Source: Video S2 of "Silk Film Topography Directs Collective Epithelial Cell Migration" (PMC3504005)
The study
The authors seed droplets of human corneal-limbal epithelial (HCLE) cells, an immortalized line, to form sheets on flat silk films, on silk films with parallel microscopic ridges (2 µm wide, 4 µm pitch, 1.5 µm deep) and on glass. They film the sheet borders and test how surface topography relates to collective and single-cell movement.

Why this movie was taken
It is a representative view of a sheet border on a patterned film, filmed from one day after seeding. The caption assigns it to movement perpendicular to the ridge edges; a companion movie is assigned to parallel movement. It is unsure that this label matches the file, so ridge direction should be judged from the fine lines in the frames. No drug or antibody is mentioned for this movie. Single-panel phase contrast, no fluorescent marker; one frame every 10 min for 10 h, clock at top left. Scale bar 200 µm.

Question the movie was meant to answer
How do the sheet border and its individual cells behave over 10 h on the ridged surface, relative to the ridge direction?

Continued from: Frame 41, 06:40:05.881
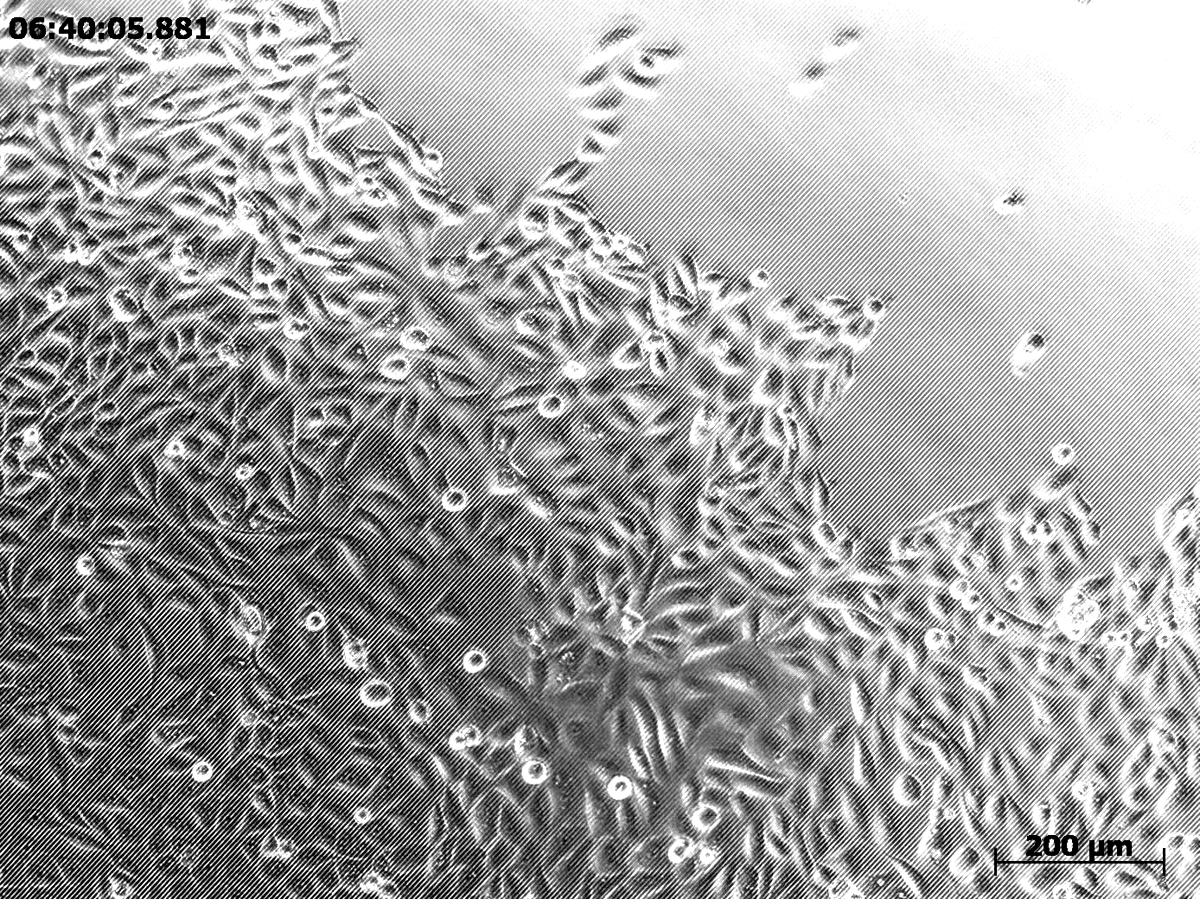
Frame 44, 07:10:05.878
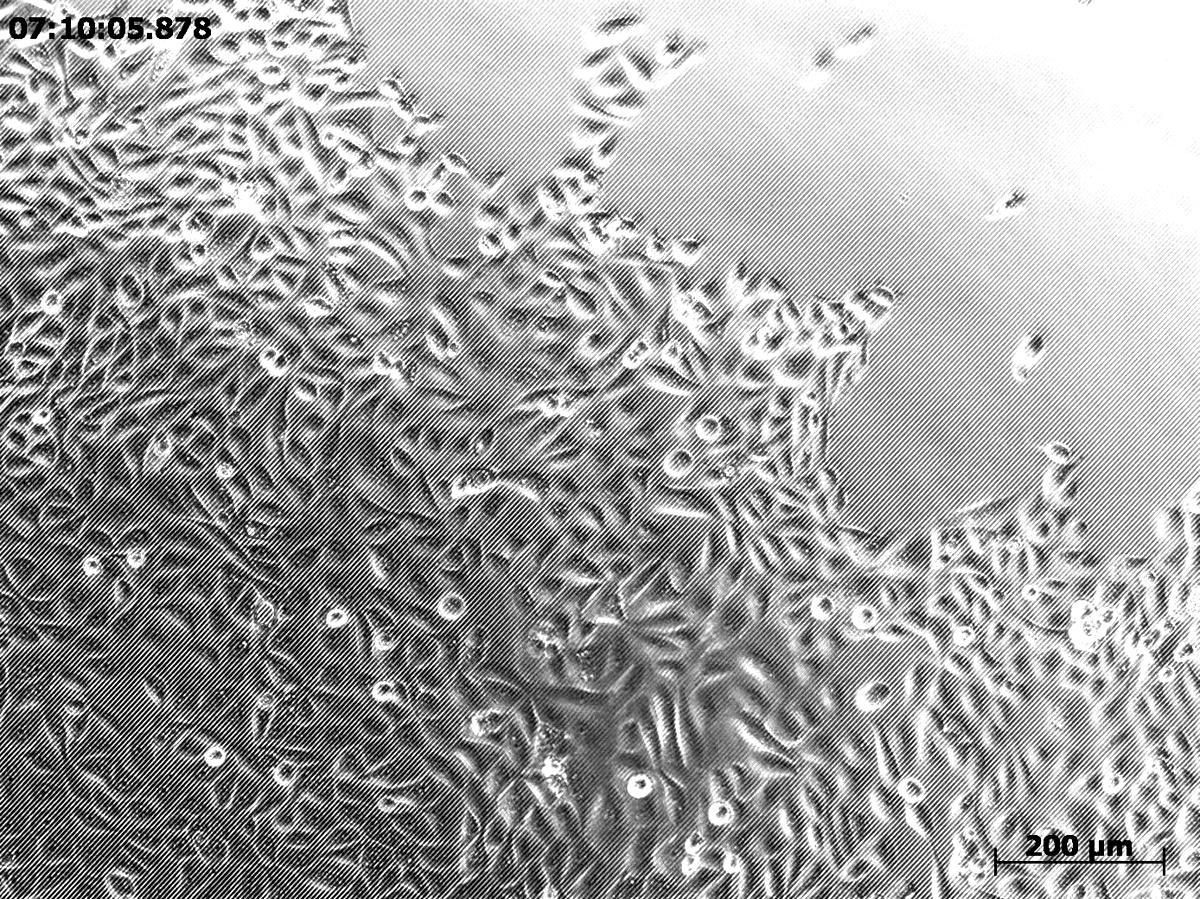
The sheet is exchanging edge tension for local spreading. The strip below the uppermost cluster, taut across the ridges earlier, gives way by 07:00 into short, lobed cells that bulge about 30 µm over the film. A loosened junction or adhesion, followed by contraction, could explain this. In the middle cluster, the neck thickens and the outer group's cells flatten and broaden, probably because regained contacts favour spreading over fast travel. That group's leading tip gains only about 25 µm, while the pair farther out stays stretched near the ridge direction and creeps outward along it.

Round interior cells drift about 20-25 µm toward the border, some sideways and one nearly along the ridges, so the sheet still moves as a body. Behind the deep recess, many spindles still cross the ridges.

Two interior round cells become pairs by 06:50 and respread by 07:10, fitting division, and several behind the recess round up. Another round cell turns granular by 07:00, perhaps dying. The leading cell of the cluster beyond the recess respreads without a visible pair, so mitosis there is unsupported.

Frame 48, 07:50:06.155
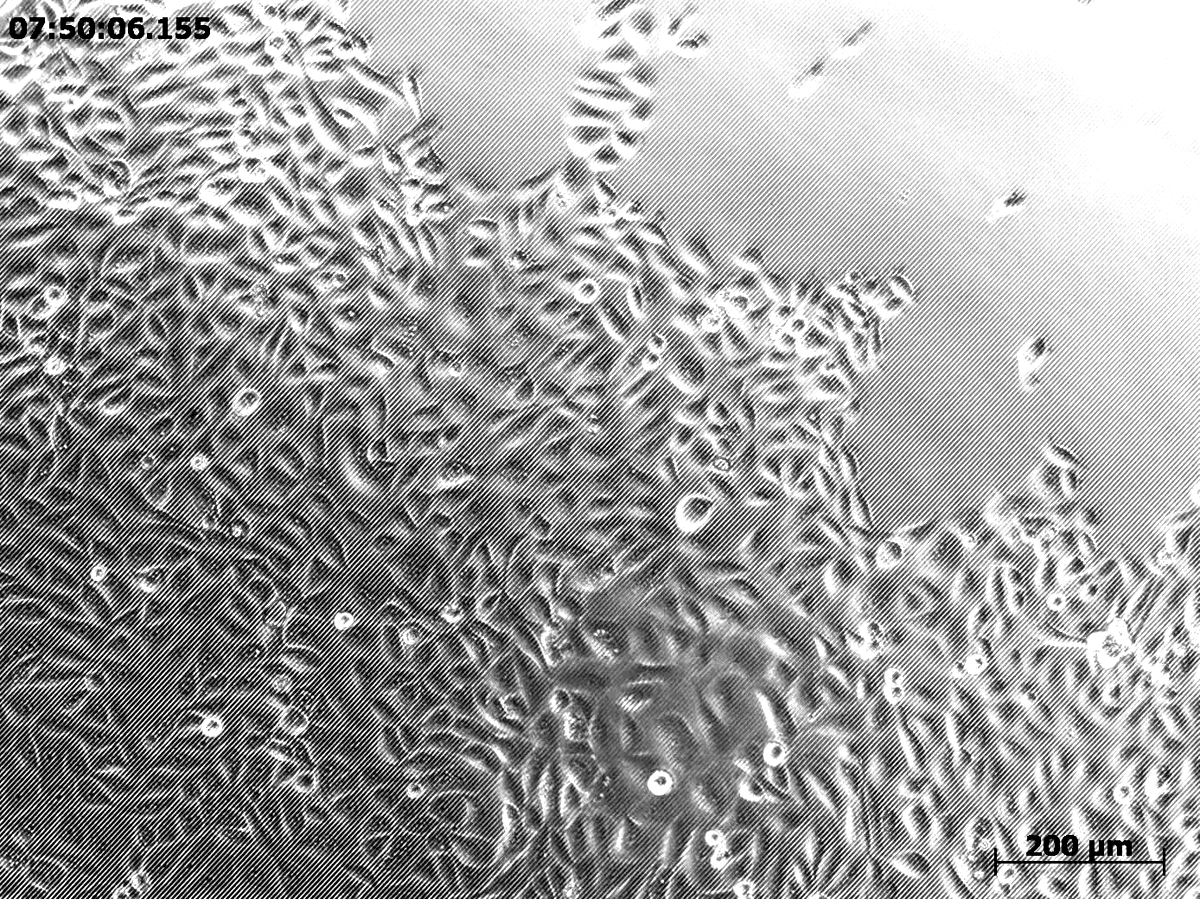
The cross-ridge alignment behind the deep recess is shifting rather than disappearing. Where the fan lay, some spindles shorten by 07:50 into broad, curved, flatter cells, but cells just closer to the scale bar stay strongly aligned, with axes 65-80° from the ridges. Local tension or crowding may have eased in one patch and persisted in the next. One spindle instead rounds up by 07:30 and stays round, probably entering mitosis.

The recess's left flank moves about 30 µm over the film, oblique to the ridges, whereas the cluster on the far side stalls. The middle cluster's chain thickens into a compact column. Although the column points outward, many of its cells lie across it, so a group's direction need not match its cells' axes.

On bare film, the lower cell of a pair moves back about 25-30 µm, roughly along the ridge axis. This backward movement suggests guidance biases axis more than polarity, but it is one cell.

Two round cells left of the recess become pairs by 07:20 and another below it by 07:50, fitting division. A large teardrop-shaped cell nearby rounds up by 07:50; mitosis or detachment remains open.

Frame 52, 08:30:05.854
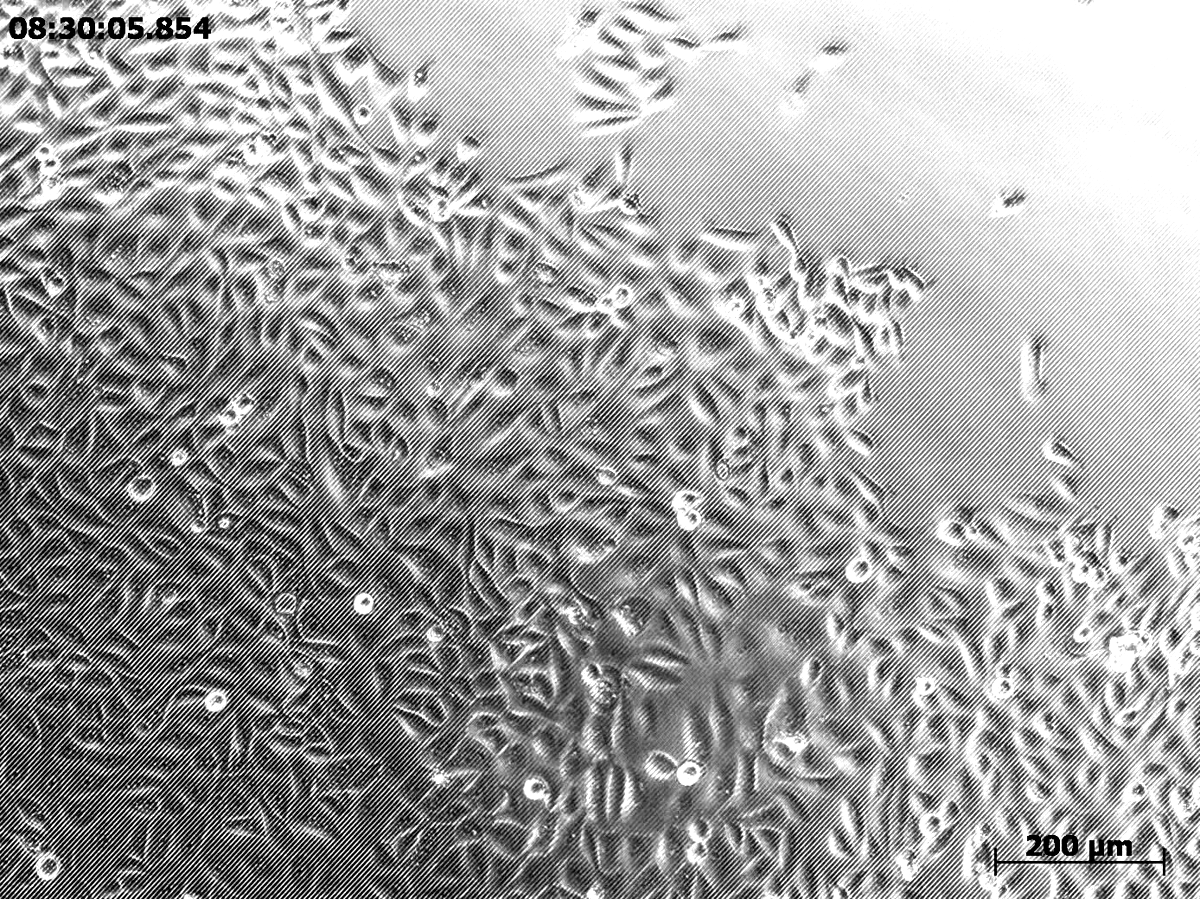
The sheet has lost the column that the middle cluster had rebuilt, so that reconnection was not lasting. Its neck opens by 08:10, and by 08:30 the column's rear has withdrawn about 50 µm while the tiny speck stays put. Outward pull by the group probably exceeded what its last rear junctions could bear; stretched cells along the remaining border fit that tension. The group travels outward more steeply than the ridges, and many of its cells still lie across them even when detached. One lone cell on the film also lengthens steeply, about 40° off, so not every free cell follows the ridges. The isolated pair, however, stays stretched along them.

The neighbouring cluster extends spindle-shaped cells about 30-40 µm over the film, and the straight spindles flanking the deep recess shorten by 08:20.

The large teardrop-shaped cell was entering mitosis: it stays round until 08:20 and becomes a pair by 08:30. Another interior round cell pairs by 08:20. Behind the recess, one round cell turns into a bright granular mass by 08:10, perhaps dying.

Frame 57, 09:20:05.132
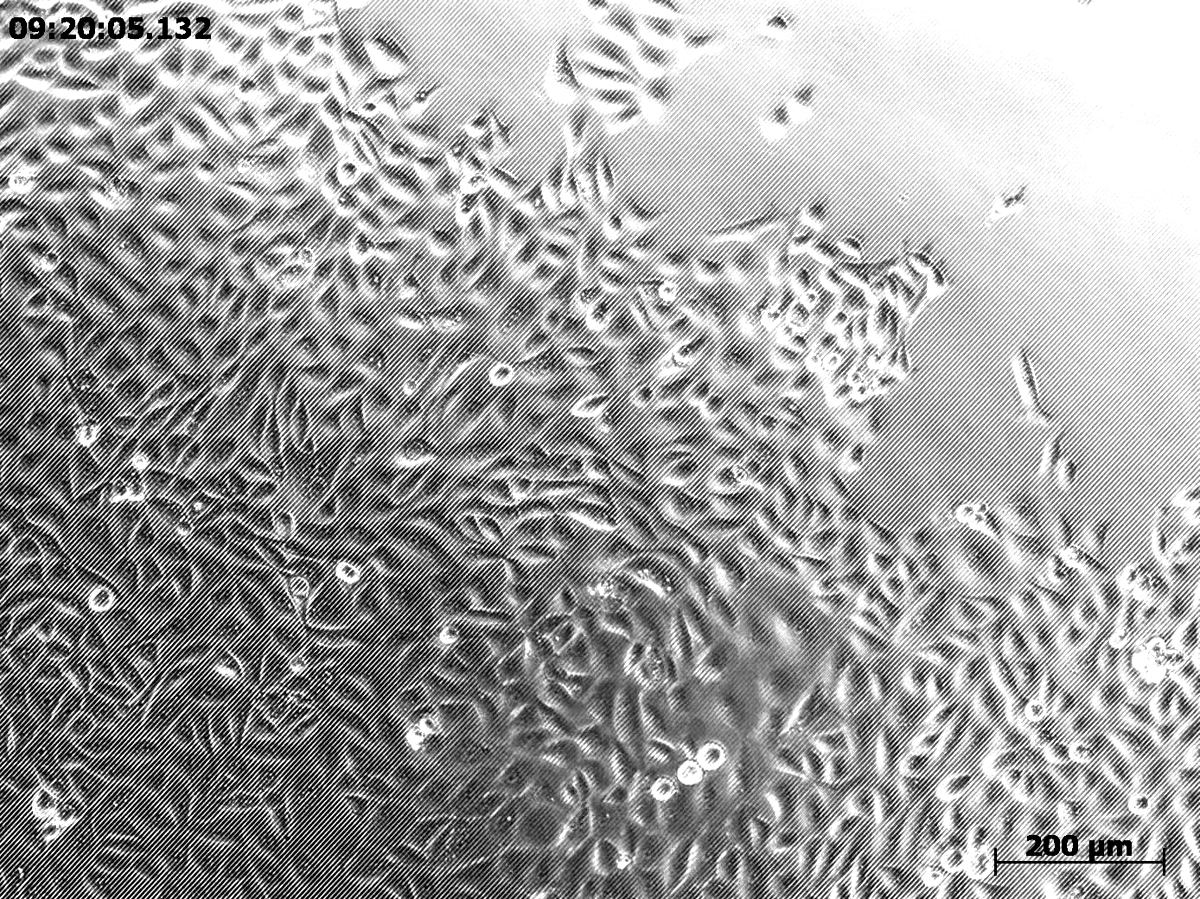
The sheet is reaching back toward the group it lost, while its interior moves in separate streams. Spindle-shaped border cells start projecting from the middle cluster by 08:50 and by 09:20 nearly touch the detached group's rear, probably by crawling into the gap; contact is not yet certain. On the film, one lone cell now tilts about 60° across the ridges, while the isolated pair stays stretched along them and moves about 55 µm back toward the sheet near that axis. Guidance therefore acts on some free cells and not others, and without fixing their polarity.

The front above the deep recess gains about 30 µm. Behind the recess, granular cells drift about 40-55 µm toward the border, whereas a round cell farther left moves about 40 µm up and away from the recess; the tiny speck stays put. A band of spindles also forms across the ridges by 09:00, fitting local flow or tension. The recess itself does not fill.

Three interior round cells become pairs and flatten by 09:20, consistent with division. Three others are round beside the sparse patch by 09:10; the brightest has not split in 50 minutes, so stalled mitosis or loosened attachment is possible.

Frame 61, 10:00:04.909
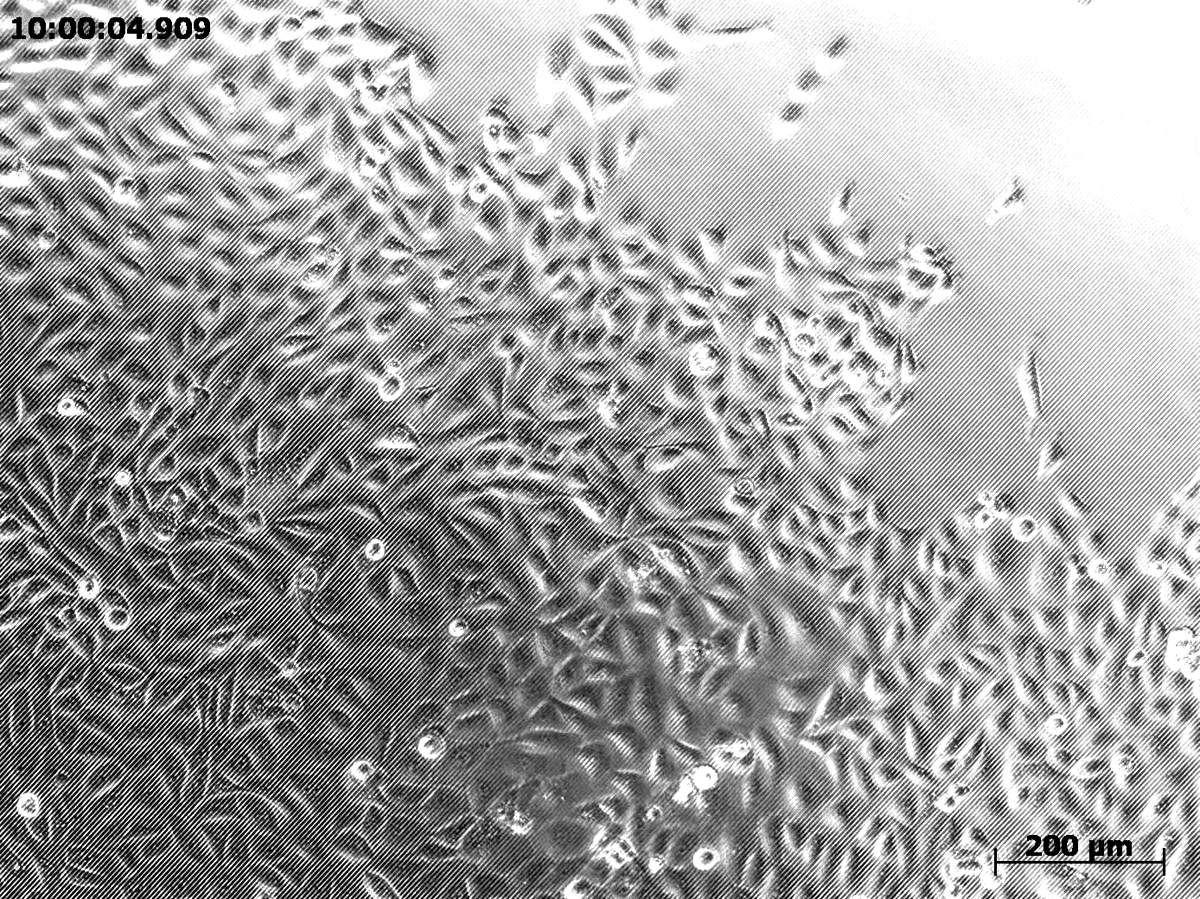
The sheet ends the movie still crawling and dividing, with no uniform response to the ridges. The border left of the middle cluster and the tip above the deep recess gain only about 10-20 µm, and the recess stays open. Middle-cluster cells now lie against, or almost against, the detached group's rear, so reconnection is likely but junctions are unproven. The lone spindle beyond the deep recess keeps its place, lying well across the ridges, while a border cell on the recess's far side reaches to within a few tens of micrometres of it. Farther out, the pair turns outward again and a third cell joins it, the three lined up near the ridge direction, yet a neighbouring spindle lies well across it. Guidance of free cells is therefore partial.

Inside, granular cells again drift about 50 µm toward the border, while spindles converge above them by 09:50, fitting local tension. The blurred patch nearby stays fixed as cells flow, so part of the "sparse" area may be optical.

Two of the three round cells there become pairs by 09:40, fitting division; the brightest remains unsplit, so arrest or detachment is still possible.

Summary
The HCLE sheet advances steadily and as a connected layer: border cells crawl onto bare film and, probably, pull on followers through cell junctions, while cells hundreds of micrometres behind drift outward from the first 20 minutes. Interior crawling may contribute, and phase contrast cannot say where the force arises. Most stretches of the border gain roughly 10-30 µm every half hour. By 10:00 the border stands about 300 µm ahead of its start at the median, from about 110 µm at the deep recess to over 400 µm just beside it.

The advance is uneven. Edge strips stretch and give way (02:30-03:00, 05:10-07:10), and the middle cluster sheds cells (04:10-05:10), rejoins them (06:10), loses the group (08:10-08:30) and reaches it again, or nearly so, by 10:00. The border becomes clearly more ragged only after about 04:00, and the deep recess never closes. Rounded cells become pairs and flatten throughout, so division continues during migration; its contribution was not measured. Interior cells drift in locally different directions. A few granular cells may be dying.

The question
The movie answers partly. The ridges, about 4.3 µm apart and absent from the flat-film movie, run steeply across the border, so outward advance here is close to parallel to them, not perpendicular as captioned. In the companion movie captioned parallel, the border lies nearly along the ridges, so the two labels look swapped. Measured alike, the border gains about 310 µm here, about 420 µm on flat silk and only about 85 µm in the companion. Ridges crossing the path may therefore slow a sheet more than ridges along it speed one, but each is a single film.

Interior cells never line up with the ridges; most axes cross them, nearer the border's line, though shading exaggerates this. Free cells show a partial bias. An isolated cell, which probably divides near 03:20, and then its pair move repeatedly out and back along the ridge axis, and most elongated lone cells lie within 30° of it. Others turn across (08:30, 09:20), and travel directions of lone cells overall are scattered. Guidance is weak in the sheet and partial in free cells; replicate films with tracking are needed.

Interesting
1. Shed cells and the sheet repeatedly meet again: the chain reconnects at 06:10, parts by 08:10 and is nearly rejoined by 10:00. Leaders may outpull junctions that can re-form, or they may simply meet by chance. The separations are clear; restored adhesion is not. Test with labelled E-cadherin and traction imaging, plus junction blockade.

2. Cells line up across the ridges along taut edges and behind the deep recess (from 03:30). This order shifts from patch to patch and is still strong near 09:00. Tension may outweigh topography. I am confident of the pattern but only moderately of the cause, since crowding or flow could do the same. Test with laser cuts, myosin inhibition and flat-film controls.

3. The isolated pair goes out along the ridges between 05:30 and 07:00, back by about 90 µm by 09:20, then out again. Ridges may set a free cell's axis without setting its polarity. The movement is clear, but it is one pair. Test by tracking many sparse cells on ridged and flat silk with a polarity reporter.

4. A border tip cell rounds by 01:00-01:10 and looks like a pair at 01:30; another does so between 05:00 and 05:40. Leaders may divide without leaving the front, with neighbours sustaining the advance. Division is likely, the role speculative. Test with histone and actin reporters, tracking tip speed through mitosis and after proliferation block.

